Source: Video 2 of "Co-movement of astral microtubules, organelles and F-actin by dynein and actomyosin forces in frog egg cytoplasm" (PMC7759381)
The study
The authors use cell-free cytoplasm from Xenopus laevis eggs, with its actin intact and driven into interphase, to study how microtubule asters are positioned in very large cells. Asters grow from artificial microtubule organizing centers (MTOCs): 2.8 µm beads coated with an activating anti-Aurora kinase A antibody. Extract is held about 20 µm deep between two passivated coverslips. There are no whole cells.

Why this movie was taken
It images several components of the cytoplasm in one field containing several MTOCs. No inhibitor is mentioned for this movie. Four panels show the same field: microtubules (cyan, tubulin-Alexa Fluor 647, top left), F-actin (green, Lifeact-GFP, top right), endoplasmic reticulum (red, DiI, bottom left) and differential interference contrast, DIC (grey, bottom right), in which organelles can be seen. Most such movies in the paper are widefield with a 20x objective. The printed clock runs from 0.0 to 23.4 min; asters are already present at 0.0. Scale bar 100 µm.

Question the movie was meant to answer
How do microtubules, ER, F-actin and other organelles behave relative to one another and to the MTOCs over time, inside asters and between them?

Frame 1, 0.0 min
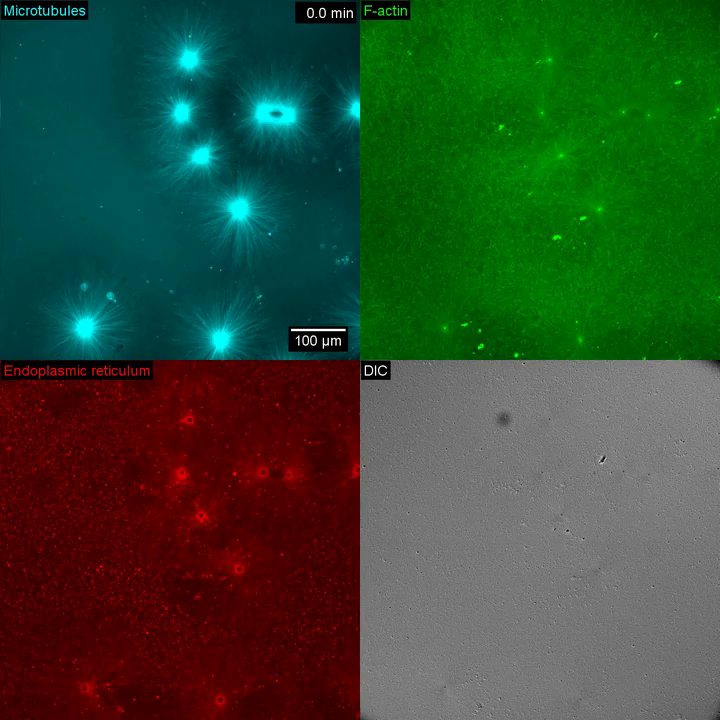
This is undiluted frog egg cytoplasm in interphase, spread as a thin layer without cell boundaries, so any organization must come from its own filaments, motors and membranes. Aurora A-coated beads act as artificial centrosomes: they nucleate microtubules whose plus ends generally grow outward. In such extracts, dynein can haul ER and other organelles toward the minus ends at the bead, while actomyosin forms a contractile gel that can resist or drive movement. Where neighbouring asters meet, antiparallel overlaps can recruit cytokinesis signalling proteins, and Aurora B among them is needed to clear F-actin and organelles there (PMC13640693). The movie asks whether these components move together or slide past one another.

At this point the asters are young and mostly separate. Microtubules radiate roughly 60–100 µm from dense centres, and only the closest pair, about 45 µm apart, already shares one array. Even there, a small core between the two beads is poorer in microtubules, ER and, more weakly, F-actin. The darker tubulin background around the asters probably reflects soluble tubulin being consumed by polymerization. ER has begun to collect as a ring around each bead, but much of it is still scattered as puncta, especially in the aster-free cytoplasm. F-actin is a nearly continuous meshwork with small foci at the MTOCs and no clear gaps between the separate asters. DIC shows organelles still widely dispersed, so large-scale partitioning has not yet occurred.

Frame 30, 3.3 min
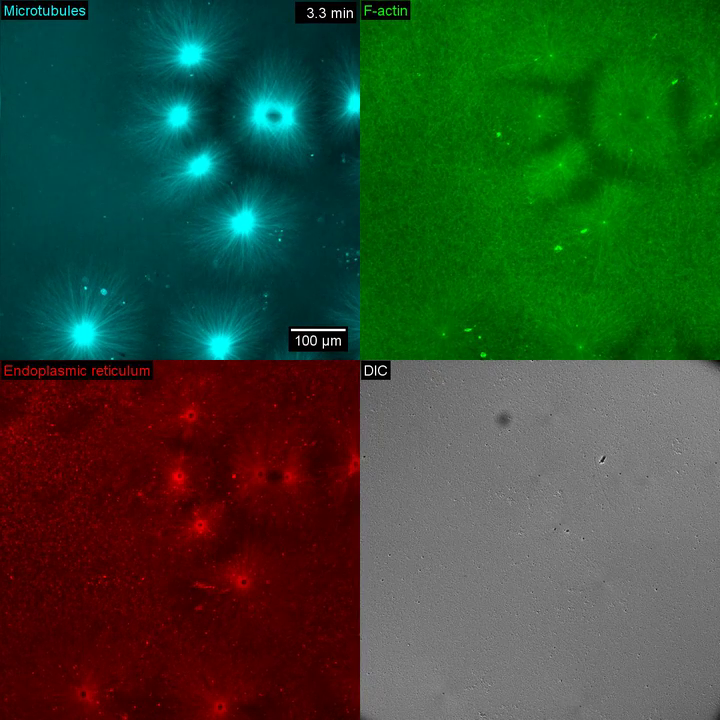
Neighbouring asters are now dividing the cytoplasm between them. F-actin was continuous at first, but from about 1.7 min it thins along the borders between asters. By 3.3 min these have become connected dark bands that outline the close pair as one disc, while the meshwork persists inside asters and in the aster-free cytoplasm. This placement fits local actin disassembly triggered by antiparallel microtubule overlaps, though no signalling protein is labelled here.

The asters also move apart: adjacent MTOCs in the chain gain roughly 10–15 µm of separation, and its lowest member travels about 21 µm away from the group. Actin aggregates and ER beside that aster move about 20 µm in the same direction, and so does the fine granular texture in DIC, so the gel, aster and unlabelled organelles probably travel together. Intact actomyosin contracting away from the weakened borders could drive this; dynein pulling is an alternative, and bulk flow may contribute.

ER gathers into broader halos around the beads, leaving borders depleted. Within the close pair, the beads edge a few micrometres apart and the core between them, poor in microtubules, ER and more weakly F-actin, roughly doubles in area. It stays a closed spot that never reaches the disc's rim, so any partitioning there is incomplete.

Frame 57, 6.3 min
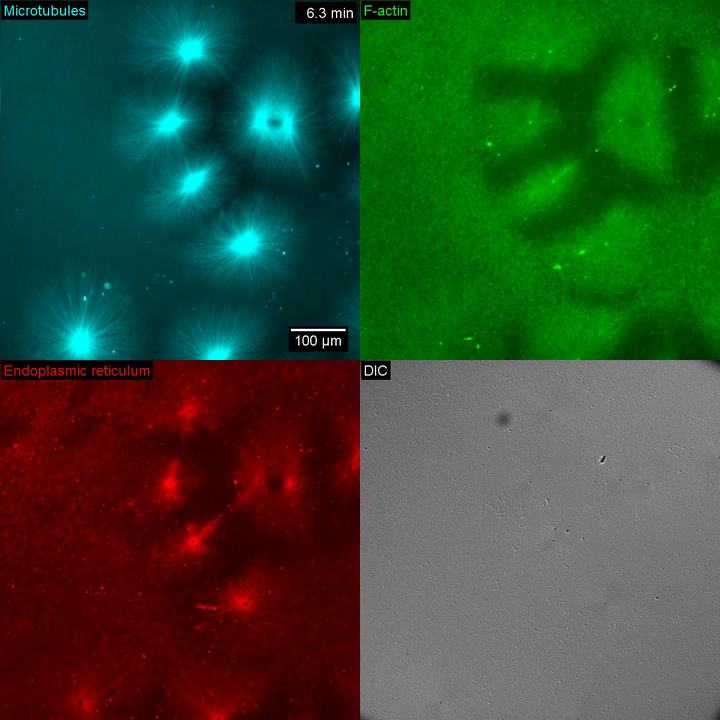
The asters now move as mechanical units: microtubules, ER, F-actin and the organelle texture in DIC travel together while the actin-poor borders between them widen to tens of micrometres. The lowest chain member moves about 37 µm, roughly 12 µm/min and faster than before, and nearby actin and ER aggregates shift by almost the same amount. Spacing within the chain grows by about 15–25 µm. The asters near the bottom edge drift the same way, but only 15–19 µm, so bulk flow probably explains part of the motion.

The borders open outward while F-actin stays continuous with the aster-free cytoplasm, where an unbroken gel could contract and pull the asters. The third chain member, flanked by two borders, stretches, and its microtubules, F-actin and ER align along one axis, with ER trailing toward the close pair. This suggests tension or flow through a linked composite.

A new faint actin-poor border appears by about 5.3 min ahead of the advancing lowest chain member. The close pair still shares one actin domain: its small core remains mildly F-actin-poor and loses ER, but has stopped widening and does not open into a border.

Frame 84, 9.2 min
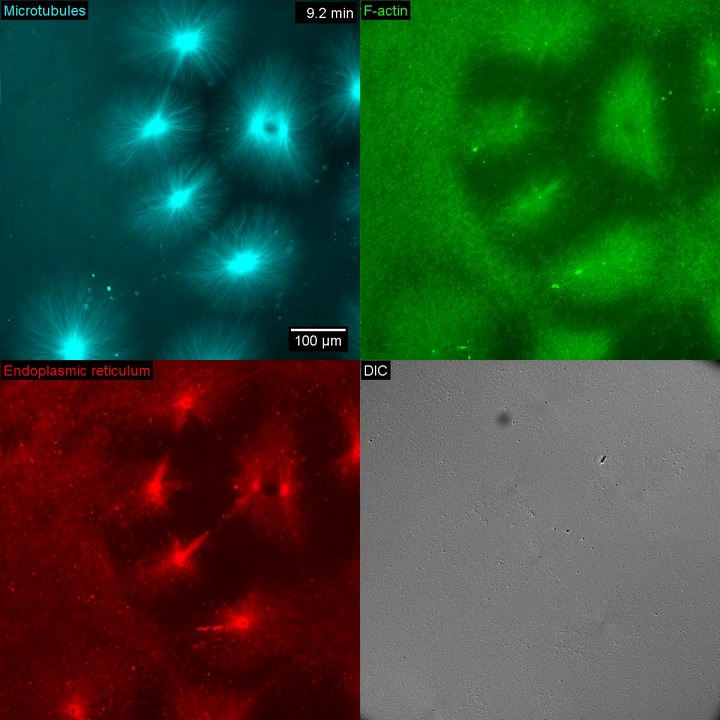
The asters keep fanning apart as the gel around the group retracts. The third and fourth chain members now move fastest (each about 37 µm, near 12–13 µm/min) and the second about 27 µm, while the close pair shifts only about 13 µm. These unequal, diverging movements argue against uniform drift alone.

F-actin-poor borders broaden and merge, leaving the second and third asters with shrinking actin islands only weakly joined to the outer gel, whose edge recedes in the same direction. F-actin and ER signals in that outer gel have crept up by roughly a fifth since the start while tubulin there has not, as expected if it is compacting. Contraction of the gel probably still pulls the asters, although dynein pulling remains possible. ER is cleared from the same zones, so the gel and membranes retract together; microtubules still span them, including a bundle linking the first two asters.

ER draws out into tails, several trailing back toward neighbours, consistent with tension or drag. The third aster's tail already reaches the close pair as a thin, beaded strand. A coarse organelle cluster in DIC shifts about 26 µm alongside the second aster and its actin aggregate, and finer DIC granules move with all three asters.

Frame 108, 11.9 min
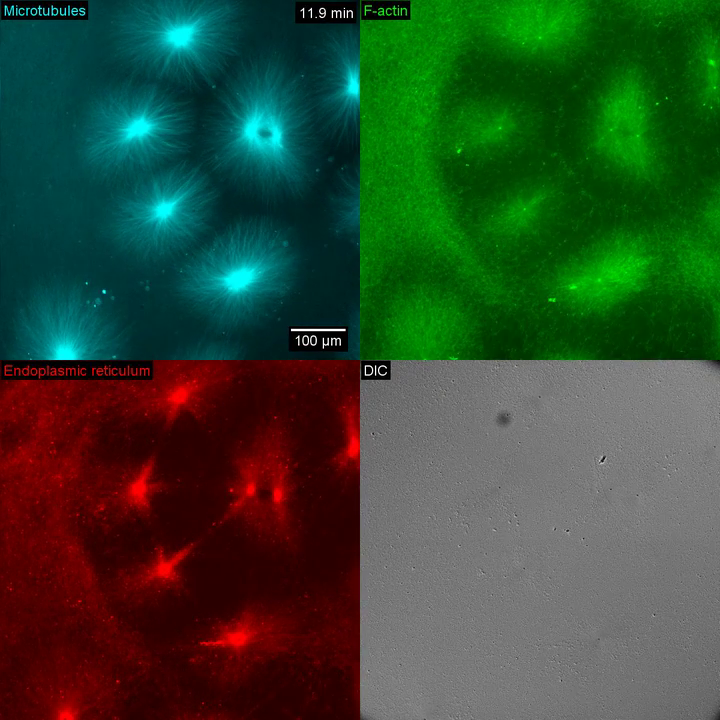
The asters are losing most of their visible F-actin connection to the outer gel, yet both the second and third keep moving. They become dim, shrinking actin islands behind an almost continuous F-actin-poor moat, while the gel's edge recedes roughly 30–35 µm and its F-actin and ER signals keep rising. The third aster still moves about 35 µm (near 13 µm/min), the second and fourth about 30 µm each, versus about 13 µm for the close pair. Residual actin links, flow behind the retracting gel or dynein pulling could sustain this. The moat also faces aster-free cytoplasm, so antiparallel overlaps alone may not explain clearing there; gel retraction probably contributes.

F-actin is not simply erased between asters: sparse puncta now line up along short stretches midway between the second aster and the close pair, the first sign of a fine boundary structure.

ER and organelles remain coupled to the motion: an actin aggregate and a coarse DIC cluster near the second aster shift about 30 µm, whereas nearby stationary specks rule out stage drift. The third aster's ER strand to the close pair stays nearly continuous and straight as it lengthens to about 210 µm, as if drawn out under tension. Its microtubules meanwhile become more evenly radial, suggesting weaker stretching of the aster itself.

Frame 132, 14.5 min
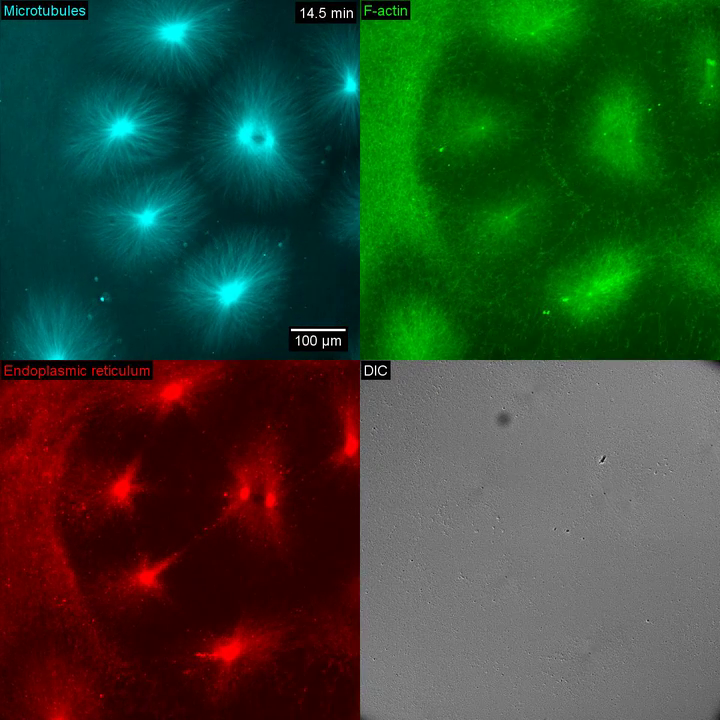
The asters keep spreading without slowing, even as their visible ties thin. The third covers about 36 µm (near 14 µm/min), the second 31 µm and the fourth about 30 µm, against about 15 µm for the close pair. The third moves fastest although its island has lost about a third of its F-actin since 6.3 min, and the fourth, with roughly twice as much, is no faster, so local actin content alone does not set speed. The gel edge recedes roughly 30 µm in step with the second aster, as do its actin aggregate and a DIC organelle cluster. Behind that edge the F-actin and ER signals are now about one and a half times their starting values while tubulin falls, good evidence that the gel is compacting. Its contraction, transmitted by flow or sparse links, fits the motion, although dynein remains possible.

The third aster's ER strand stretches from about 210 to 230 µm and becomes thin and beaded, so it probably offers little restraint.

Within the F-actin-poor zone, the actin puncta strengthen into a clear thin line about midway between the close pair and the second and third asters, with a branch running between the third and fourth. This resembles a set of aster–aster boundaries, so disassembly there is incomplete; whether the puncta assemble locally or gather as residual filaments is unresolved.

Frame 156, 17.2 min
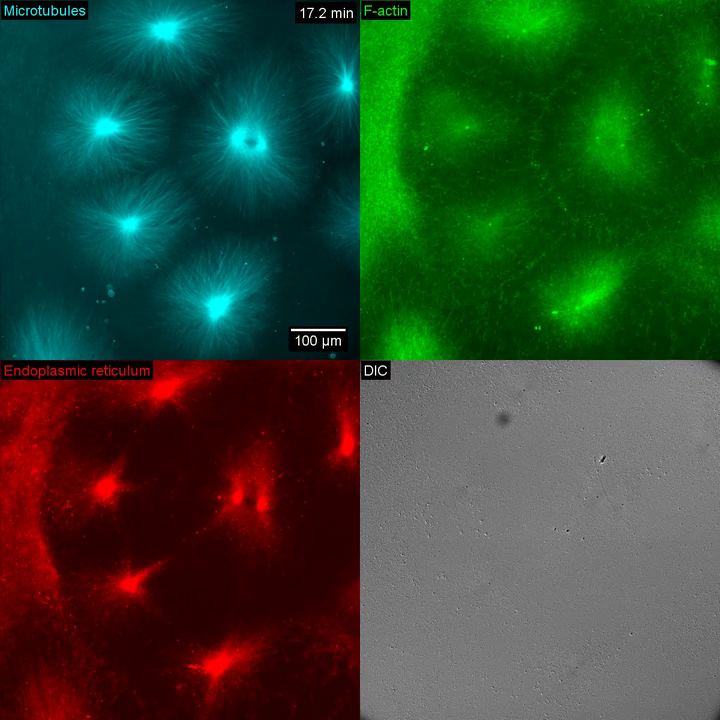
The asters keep spreading at nearly the same pace, and the group now seems paced by the retracting gel rather than by each aster's own actin. The third and fourth move about 34 µm each and the second 29 µm, so the third no longer leads; it eases slightly, to roughly 12–13 µm/min. The close pair moves about 15 µm. The gel's edge recedes about 30 µm and the actin aggregate beside the second aster shifts about 28 µm, while fixed DIC specks stay put. The gel's F-actin and ER signals climb faster than before, to nearly twice their starting values, so compaction continues. Flow behind the contracting gel or sparse links fits this, but dynein remains possible.

The third aster's ER strand thins to a faint, interrupted trace as the gap reaches about 250 µm, and no abrupt recoil or acceleration follows, supporting little remaining restraint.

The F-actin puncta persist as branching lines that appear to meet between the close pair, third and fourth asters, about as distinct as before. Their persistence as the asters separate strengthens the aster–aster boundary reading, although assembly and gathering of residual filaments remain indistinguishable.

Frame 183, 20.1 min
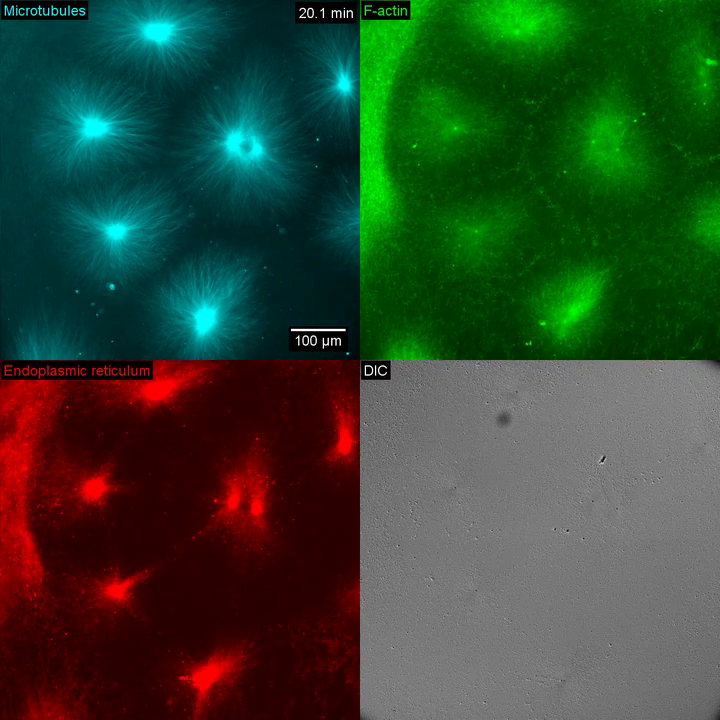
The asters are beginning to slow, and most of the group does so together. From about 16–17 min the second aster falls from 11 to about 7.5 µm/min (22 µm over the interval), the third from nearly 13 to about 10 µm/min (29 µm), and the close pair, far from the gel edge, from 6 to about 4 µm/min (12 µm). Only the fourth holds its pace for longer, moving about 35 µm and easing near the end. The gel's edge recedes about 26 µm, also a little slower than before, and the actin aggregate by the second aster about 20 µm.

The outer gel's F-actin signal rises steeply to more than twice its starting value. This strengthens the view that gel contraction paces the asters and is being opposed as the gel becomes denser or stiffer, although shared drag or dynein pulling cannot be excluded.

The second aster's ER retracts its pointed trailing tail and becomes more compact, consistent with lower drag. The third's faint ER strand persists, beaded, across about 260 µm.

Fine organelle texture in DIC still travels with the second, third and fourth asters, while isolated specks stay fixed. The F-actin lines between asters remain as distinct as before, and a brighter spot marks where those between the top, second and close-pair asters meet.

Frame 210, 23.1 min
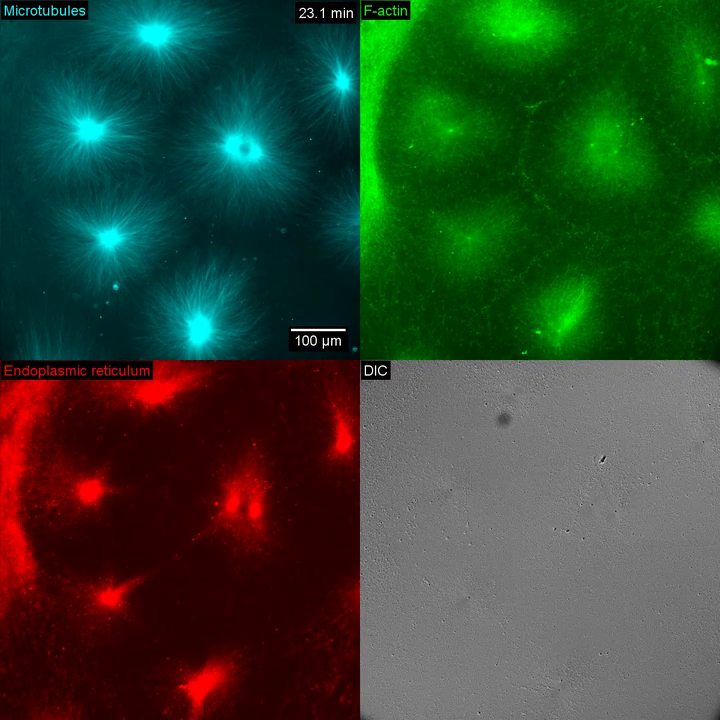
The whole aster group is now decelerating, the fourth aster included. The second aster moves only about 10 µm (3–4 µm/min), the third 18 µm and the fourth about 21 µm (6–7 µm/min), and the close pair about 5 µm. The gel's edge recedes roughly 15 µm and the second aster's actin aggregate about 8 µm, so gel, aster and aggregate still slow together. The outer gel's F-actin signal rises only half as much as in the previous interval, so it is probably compacting towards its limit or losing contractile drive, but weaker dynein pulling would look similar.

The F-actin lines between asters persist at about the same strength, still punctate, while the branch between the top aster and the close pair brightens at its junction with the second aster's boundary, so each aster sits in its own territory. Slower flow may let boundary actin accumulate there, but local assembly is equally possible. The second and third asters' actin islands also brighten modestly, suggesting some recovery.

The third aster's beaded ER strand still spans about 280 µm. Within the close pair the beads lie about 44 µm apart, near their starting spacing; F-actin has refilled the core between them and ER is refilling it, and their microtubules tighten into a ring around a smaller gap.

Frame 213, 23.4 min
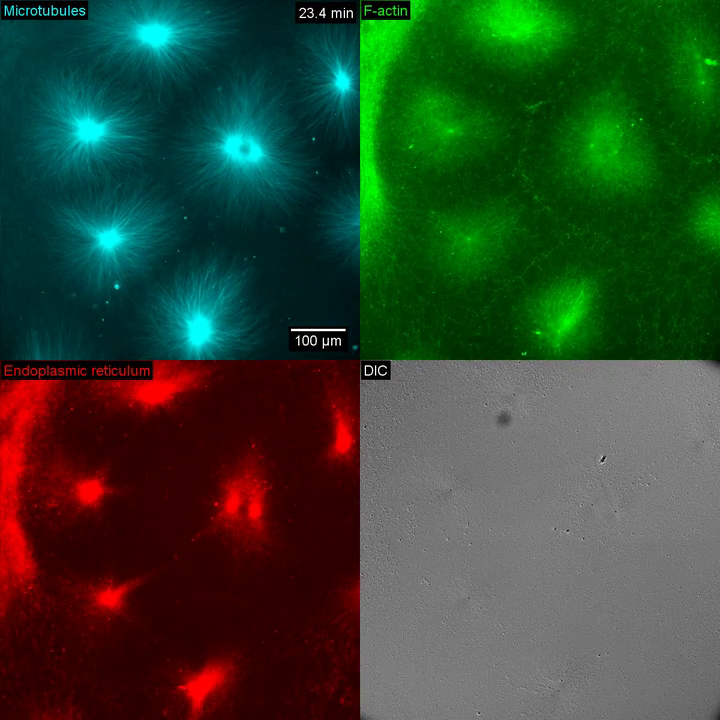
The cytoplasm holds its partitioned state over these last 0.3 min. Asters shift by no more than about 1–2 µm, too little to tell slow residual spreading from arrest. The ER strand from the third aster, the F-actin lines between territories and the gel edge all persist, so none of them collapses or recoils as motion fades.

The end state shows how the components relate. Each aster keeps a compact ER core and an F-actin island centred on its MTOC, and these have travelled with it as one body, along with the fine organelle texture seen in DIC. Between asters, ER and bulk F-actin are sparse, while thin F-actin lines mark several midzones and microtubules reach well beyond the ER cores. The outer gel, meanwhile, holds more than twice its starting F-actin and ER signal. Transport is therefore largely shared, but the components do not end up identically distributed. Gel contraction acting on linked asters remains my preferred explanation for the spreading. With no inhibitor here, co-movement alone cannot separate actomyosin pulling from dynein or flow.

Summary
In this cell-free egg cytoplasm, bead MTOCs organize microtubules while ER and an actin gel become mechanically coupled to them. At 0.0 min F-actin was nearly continuous and organelles were dispersed. From about 1.7 min F-actin thinned between neighbouring asters, and by 3.3 min connected actin-poor borders had formed, probably through local disassembly at antiparallel microtubule overlaps. ER gathered around the beads and left the borders.

The asters moved apart from the first minutes and fastest from about 6 to 17 min (up to 12–14 µm/min), carrying actin islands, ER and DIC-visible organelles. The outer gel and its ER retracted too, merging the borders into a broad cleared zone by 11.9 min, while F-actin and ER signal in that gel more than doubled and tubulin did not, as expected for compaction. Most asters slowed from about 16–17 min, the fourth later, as the gel edge slowed. The second, third and fourth chain members travelled roughly 170–230 µm, the top aster and close pair about 80–85 µm. Gel contraction acting on linked asters is my preferred driver. In related cycling extract, myosin-II inhibition slows centrosome separation about three-fold (PMC13640693). The paper's inhibitor movie (Video 3) is captioned as showing that dynein contributes as well as actomyosin.

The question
Inside asters, microtubules, F-actin, a compact ER core and fine DIC granules move with the MTOC largely as one body (0–23.1 min). Between asters, bulk F-actin and ER are depleted while microtubules extend farther out and thin F-actin lines appear (11.9–23.4 min). Components therefore share transport but not identical distributions. Amounts also diverge: the third aster's actin island loses about a third of its signal (6.3–14.5 min) while its ER core brightens and both keep moving with the MTOC.

The movie answers this clearly for microtubules, ER and F-actin. DIC granules follow the same displacements, but their identity is unknown and fixed specks stay behind. It does not establish which motor provides the force. In Video 3, dynein inhibition leaves F-actin islands forming while ER no longer gathers at the asters, so ER accumulation and actin partitioning are separable.

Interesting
1. The close pair, about 45 µm apart at first, never separates: its spacing rises to about 52 µm near 5–6 min and returns to about 44 µm. A small core between its beads is poor in microtubules, ER and, weakly, F-actin from the start, stops growing by about 5 min, and later refills with F-actin and then ER. It may be an abortive boundary. Observation: confident; cause: tentative. Test: vary bead spacing while imaging Aurora B or the centralspindlin complex.

2. Punctate F-actin lines form midway between asters inside the cleared zone by 11.9 min, branch by 14.5 min and persist to the end; one junction brightens as motion slows. They could be new assembly or gathered remnants. Pattern: fairly confident; origin: unresolved. Test: photobleach the lines, inhibit formins or Arp2/3, and label RhoA activity.

3. A beaded ER strand stretches from the third aster toward the close pair, reaching about 280 µm, without visible recoil. ER may yield like a viscous tether and provide little restraint. Strand: confident; mechanics: uncertain. Test: cut it with a laser and measure recoil and aster speed, with uncut asters as controls.

